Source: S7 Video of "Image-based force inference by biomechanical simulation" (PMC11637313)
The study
The authors infer cellular forces from cell shapes in early C. elegans embryos by computer simulation, and compare the inferred cell surface tensions with laser-cutting experiments on the actomyosin cortex, the thin contractile layer beneath the cell membrane.

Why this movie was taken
It is an example of cutting the cortex of ABpr, a cell of the 7-cell embryo (sample 220919-E11). Live embryos (strain RJ012) carry Lifeact::mKate2 (F-actin, red) and NMY-2::GFP (non-muscle myosin, green). Embryos are mounted in buffer, compressed to 20 µm. One confocal slice is focused on the cortex. A pulsed 355 nm laser is applied for 500 ms along a line; 7-cell-stage cuts are 5 µm long and made between EMS and P2 division. Single panel, 26 µm wide (512 pixels), 1.36 s per frame, 33 frames, about 44 s. No clock or labels are printed; the frame of the cut, its position and which visible patch is ABpr are not marked. The bright green shape at lower right is not explained in the paper.

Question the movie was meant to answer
How, if at all, do cortical actin and myosin around the cut move after laser ablation, and how fast?

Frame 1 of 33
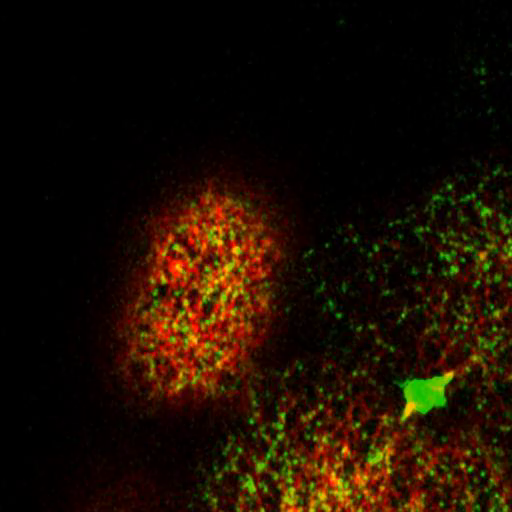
In these early embryonic cells, a thin cortex of actin filaments and non-muscle myosin II lies under the membrane. NMY-2 motors pull on the filaments, and because the network is crosslinked and attached to the membrane, that pulling becomes surface tension, which helps set each cell's shape against its neighbours and the compression of the mount. Myosin and actin also turn over within seconds to tens of seconds in related cortices, so a cut tests both stored tension and repair: a tense cortex should recoil from the line, fastest at first, at a speed that depends on tension and on drag.

Here the cortex appears intact. In the isolated cell patch, roughly 8 by 11 µm, Lifeact marks a dense mesh with NMY-2 in small clusters scattered through it, and only submicron pores, with no 5 µm slit. The patch fades at its rim probably because the rounded cell surface curves out of the focal plane. The neighbouring surfaces carry sparser actin with discrete myosin clusters, denser toward the lower patch, though focus may contribute. None shows a contractile ring. The compact body, about 2 µm across and intensely GFP-positive with actin-containing tips, lies between cell surfaces; it could be a midbody remnant or polar body, but that is a guess. A single frame cannot show whether the cortex is already flowing.

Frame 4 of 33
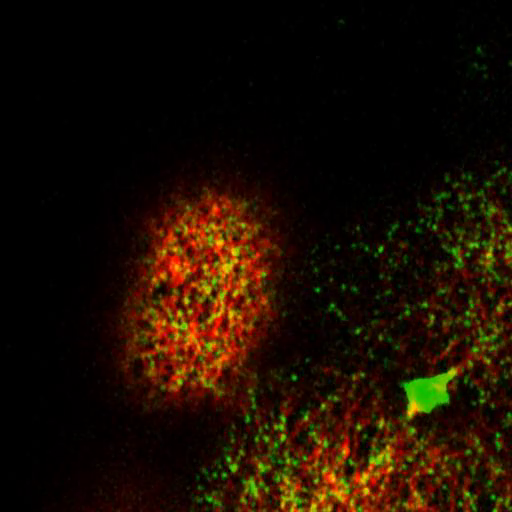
The cortex is still intact and under no visible recoil, so these 4 s serve as a baseline. Within the dense patch the actomyosin mesh mostly rearranges in place: an actin-rich spot and the small pore beside it stay put, while another pore near the patch centre gradually fills with Lifeact and NMY-2 signal. Filament turnover and small myosin-driven contractions probably both contribute, though slight focus changes could also alter so fine a mesh. A weak flow is already running, however: cortex at the end facing the lower neighbour creeps toward the patch centre at about 0.03 µm/s, while the opposite end barely moves.

On the upper neighbouring surface, cortex drifts away from the patch at about 0.05 µm/s; some NMY-2 clusters keep their identity while fainter ones come and go. Neither surface opens a 5 µm gap or shows paired movement away from a line. Balanced tension can look this quiet, so the slow motion does not mean that tension is low.

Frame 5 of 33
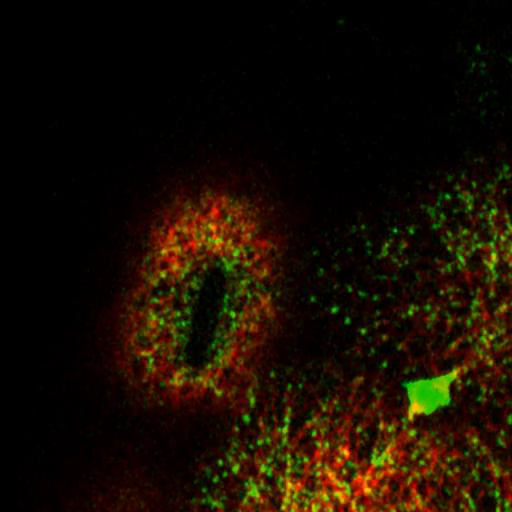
The laser has now cut the actomyosin cortex of the dense patch, which makes this cell very probably ABpr. A slit about 5 µm long appears, matching the planned cut, with Lifeact and NMY-2 both nearly absent inside it. The gap is about 1.3 µm wide in NMY-2, yet the surviving cortex on each side has moved outward by only about 0.13 µm, some 0.1 µm/s averaged over the interval. The recoil is therefore real but modest, and most of the slit's width is cortex that the pulse destroyed or bleached. Recoil could have been faster just after the 0.5 s pulse.

Lifeact also dims well beyond the slit, to roughly 45% of its level about 1 µm from the line and 80–85% at 3 µm, while NMY-2 there keeps nearly 90% or more. Neighbouring cells do not dim, so this is confined to ABpr. Actin loss or mKate2 bleaching could explain it; a loss of focus should have dimmed both. The patch outline broadly holds, no bleb appears, and neighbouring cortices show no comparable opening.

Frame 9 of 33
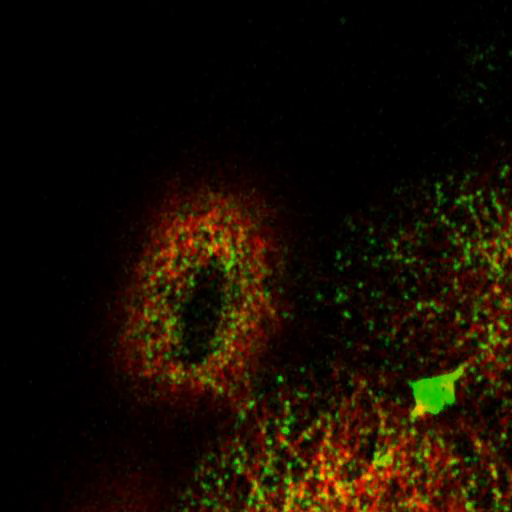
ABpr's cut cortex finishes recoiling in these 5.4 s while repair begins inside the gap. The two flanks keep separating, but by less each frame: about 0.09, 0.06, 0.03 and then almost 0 µm per side, so the opening speed falls from roughly 0.07 µm/s to nothing by about 5 s after the cut. That decay fits stored tension relaxing against drag and the remaining network. The slit rounds into an oval whose NMY-2 gap widens from about 1.3 to 1.7 µm, and its clear area hardly grows, so part of what looks open was removed by the pulse rather than pulled apart. In related blastomeres cut with a similar laser, recoil was likewise modest and brief [PMC8484649].

Faint Lifeact and NMY-2 speckles build up inside the gap, suggesting new cortex assembling on an intact membrane. Lifeact around the rim recovers very little, from about 43 to 49% of its level before the cut. No contractile ring forms at the wound.

The upper neighbour's NMY-2 clusters drift by about 0.3 µm away from ABpr, continuing that cell's earlier flow.

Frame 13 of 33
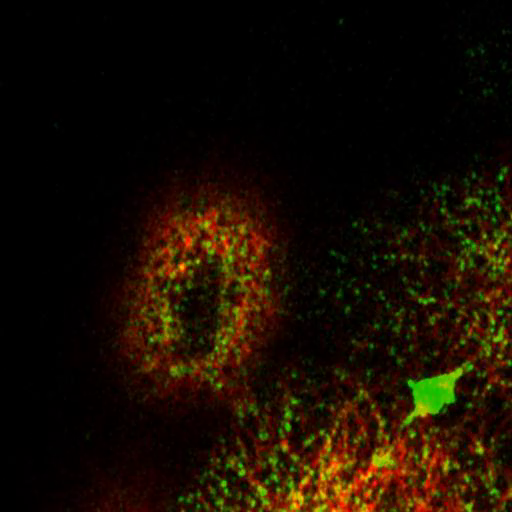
ABpr's cortical recoil is over, and the wound is now closing. The two flanks neither separate nor approach measurably after the first second or so, which fits stored tension having relaxed into drag and the remaining network. The clear opening nevertheless loses roughly a third or more of its area and shortens from 5 to about 4 µm, while its NMY-2 gap stays about 1.7 µm wide. Because the flanks are still, material must be appearing inside.

Repair looks piecemeal: Lifeact and NMY-2 speckles creep in mainly at both ends and make the edge ragged, and Lifeact along the slit reaches about a fifth of its level before the cut. Cortex at the end facing the lower neighbour also advances by about 0.2 µm, continuing the slow flow seen before the cut, so it contributes a little. NMY-2 clusters line the rim, where Lifeact is still only about half restored, but form no continuous contractile ring.

In the lower neighbour, an elongated NMY-2 cluster barely moves while Lifeact around it brightens by several per cent and filaments rearrange. The wound therefore produces no visible pull on that neighbour's cortex.

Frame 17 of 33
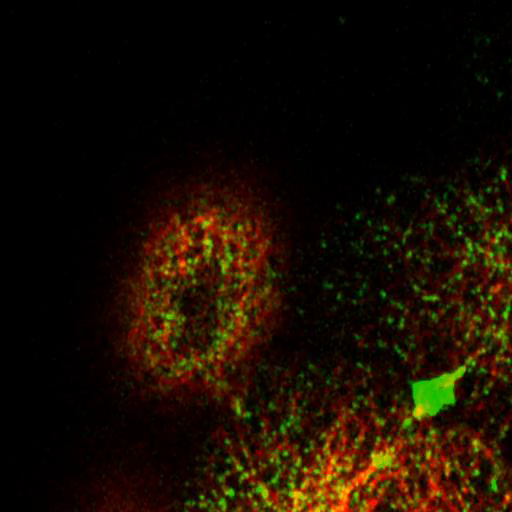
ABpr is now rebuilding cortex across the wound much faster than its edges are moving. The clear opening shrinks from roughly 4 µm long to a dark core of about 1.5–2 µm by about 16 s after the cut. Both ends contribute: the far end fills first, then a faint mesh, mostly Lifeact, spreads over the half nearer the lower neighbour, leaving the core just beyond the middle. An actin-rich spot near the far end and the myosin-rich flanks hardly move, and cortex at the near end advances only about 0.2–0.3 µm, so local assembly explains most of the shrinkage. The new mesh is probably filaments nucleated at the membrane and recruiting myosin, though slow spread from the rim could contribute. No contractile ring appears.

The lower neighbour's actin gathers into bundles running from its NMY-2 bar, which itself brightens and stays in place; local contraction there probably draws them in. The GFP-rich body keeps its size, but its thin lower process narrows and breaks into a separate spot as Lifeact concentrates at its base. Its concave sides suggest material held between cell surfaces, but its identity stays uncertain.

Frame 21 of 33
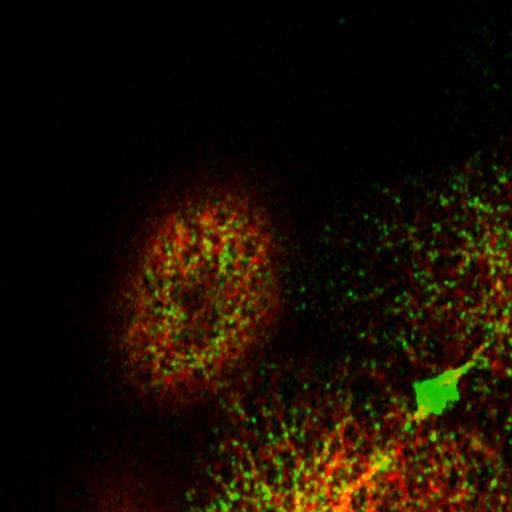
ABpr's wound now fills across its core, so a thin actomyosin mesh spans most of the gap about 22 s after the cut. The core is still open in the first 1–2 s of this interval, then shrinks to a small dark spot and finally a dim area crossed by Lifeact. NMY-2 returns only sparsely there, so actin may be rebuilding ahead of myosin, though myosin was patchy before the cut too. Myosin clusters on both flanks stay roughly in place without forming a ring. This strengthens the case for assembly in place over recoil reversing or a purse string closing; the mesh need not yet carry full tension. Elsewhere in ABpr, bright actin spots disperse, consistent with ordinary turnover.

The GFP-rich body extends its upper process by about 1 µm, with Lifeact along the thin tip. Actin growth or stretching of a tether between cells could explain this, and nothing links it to the wound.

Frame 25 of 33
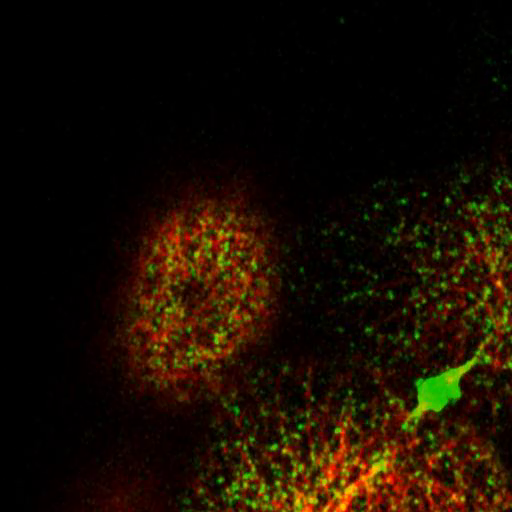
ABpr keeps knitting cortex across the wound, so by about 27 s after the cut Lifeact mesh with scattered NMY-2 clusters covers nearly all of it, at a bit over half of its density before the cut. A dim spot about 1 µm across remains near the old core; it darkens and partly fills from moment to moment, so the last stretch of repair looks fluctuating rather than steady. Myosin flecks now reach into the former gap unevenly: near the lower neighbour they have returned at least as fully as actin, while toward the far end they stay sparse. Any lead of actin over myosin is therefore local. The flanking cortex barely converges and no ring forms, as expected for assembly in place. Similar texture does not show that tension has recovered.

The lower neighbour keeps its actin bundles fanning from the persistent NMY-2-rich bar, while the upper neighbour briefly lines up myosin clusters in rows beside faint filaments. Local contraction or flow probably aligns them; an early division furrow is possible but unproven. The GFP-rich body's lower process extends slightly, reaching the spot that had lain apart from it.

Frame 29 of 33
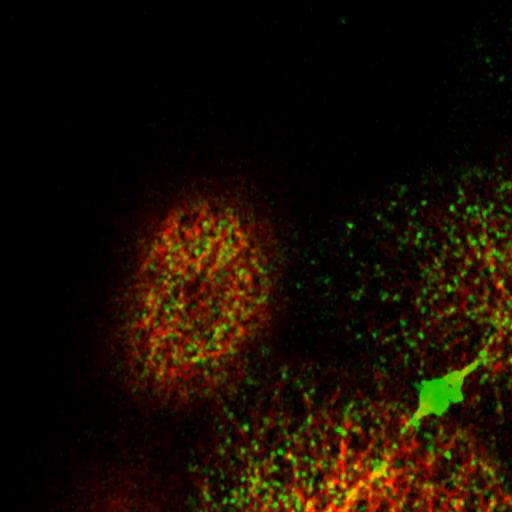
ABpr's cortex now runs almost unbroken across the wound. The dim spot at the old core lasts through the first 3 s of this interval, then Lifeact and NMY-2 largely fill it, leaving by about 33 s after the cut only small dark pores like those elsewhere in the patch. The flanks approach each other by no more than about 0.1 µm, so the last step also looks like assembly in place. Repair is not complete in amount: both markers over the slit reach only about 60–65% of their level before the cut, and Lifeact in the surrounding cortex also stays low.

Beside the repaired area, actin forms some short, aligned streaks, no more ordered overall than before the cut, and a line of actin and NMY-2 begins to form at ABpr's end facing the lower neighbour. Slow flow of cortex away from that end may gather filaments there, but this is a guess.

In the upper neighbour, the rows of myosin clusters break up into scattered spots, which weakens the suggestion of a furrow there; ordinary cortical turnover fits better. The lower neighbour keeps its NMY-2-rich bar while actin bundles around it rearrange. The GFP-rich body stays attached to both neighbouring surfaces by its processes, with no sustained growth.

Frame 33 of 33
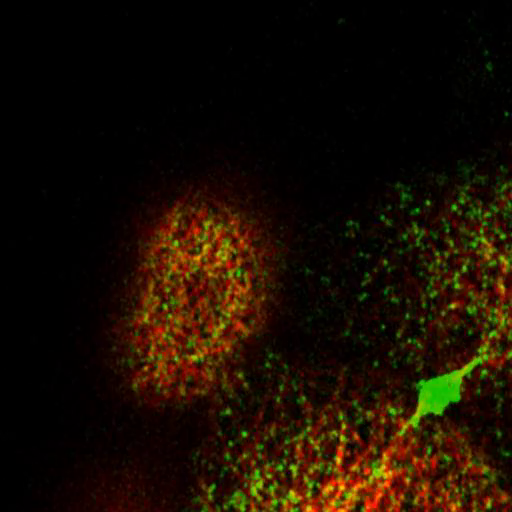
ABpr has settled into a continuous, turning-over cortex by about 38 s after the cut. The repaired region keeps its Lifeact mesh and scattered NMY-2 clusters, at about two thirds of their level before the cut, with only small pores that shift between frames, and the slit does not reopen. The aligned streaks beside it give way to a more granular mesh, but the line of actin and NMY-2 near the end facing the lower neighbour persists.

Taken together, the cut left a gap mostly made by the pulse, and the surviving cortex recoiled about 0.3 µm per side, fastest in the first frame at about 0.1 µm/s and stopping about 5 s after the cut. The gap then refilled mainly by local assembly, without a visible contractile ring. Because each frame spans 1.36 s, the true initial speed could be higher. Over the whole movie, a slow flow also carried cortex from the end facing the lower neighbour about 1.3 µm toward the wound; it began before the cut. Continuous cover does not prove recovered tension; a second cut could test that.

The lower neighbour keeps its NMY-2-rich bar, and the GFP-rich body holds its form, its processes changing only slightly.

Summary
In the cell taken to be ABpr, NMY-2 motors pull on a crosslinked actin cortex, and the resulting surface tension helps set cell shape. Before the cut (0–4 s), its mesh mostly rearranged in place, with a slow flow of about 0.03 µm/s at the end facing the lower neighbour. The laser cut it between about 4.1 and 5.4 s, leaving a slit roughly 5 µm long and 1.3 µm wide in NMY-2. Most of that width was cortex destroyed or bleached by the pulse: the surviving flanks moved outward by only about 0.3 µm each and stopped by about 11 s, as expected if released tension relaxes against drag and the remaining network. Speckles of Lifeact and NMY-2 appeared inside the gap within seconds. The opening shrank from both ends (by 22 s), actin crossed the core by about 27 s, and cover was nearly continuous by 38 s, at about two thirds of its density before the cut by 43.5 s. No contractile ring formed and the flanks barely converged, so ABpr probably rebuilt its cortex mainly by local assembly on the membrane. The slow flow brought one end of the wound about 1 µm closer to the other.

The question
Cortical actin and myosin beside the cut move outward, away from the line, modestly and briefly. Actin and myosin texture on the two flanks moves together: about 0.13 µm per side between frames 4 and 5 (about 0.1 µm/s), then about 0.09, 0.06 and 0.03 µm per frame, and almost nothing by frame 9. The width of the slit would overstate this speed several-fold, because the pulse removed or bleached cortex. The initial speed stays uncertain, since recoil may have been faster within the first 1.36 s interval. From frame 9 on, the wound refills with no more than a few tenths of a micrometre of inward flank movement. Faster imaging would fix the initial speed, and uncut controls would separate the slow background flow.

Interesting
1. Lifeact dims across much of ABpr at the cut, most strongly within 1–2 µm of the slit, while NMY-2 largely persists and neighbours do not dim (frame 5). It recovers only slowly, from about 45% to 75% near the slit by frame 33. Similar halos appear around cuts in the authors' zygote, AB and ABpl movies. Actin may depolymerise, or mKate2 may bleach and exchange. The dimming is clear but its cause is not. Swapped fluorophores, or sub-cutting laser power, would test this.

2. Actin returns somewhat ahead of myosin in the far part of the wound core, but not in the part nearer the lower neighbour, and without a ring (frames 17–25). Membrane-bound nucleators may rebuild the mesh before motors load it. I have low confidence in a general lead, since myosin is patchy and Lifeact may be partly bleached. Depleting formin CYK-1 or the Arp2/3 complex would test nucleation, and a second cut after refilling would test tension.

3. The visible cortices move apart throughout the movie: ABpr's near end flows about 1.3 µm away from the lower neighbour, that neighbour's cortex moves about 1 µm the other way, and the upper neighbour's drifts about 1.7 µm from ABpr (frames 1–33). The GFP-rich body between the neighbours moves by just under 1 µm and its processes lengthen. In ABpr and the upper neighbour the motion began before the cut, so the wound is unlikely to drive it there; cortical flow or slow cell movement could. The body could be a midbody remnant or polar body stretched between moving surfaces, but its identity is a guess. Midbody and chromatin markers, with uncut controls, would test this.

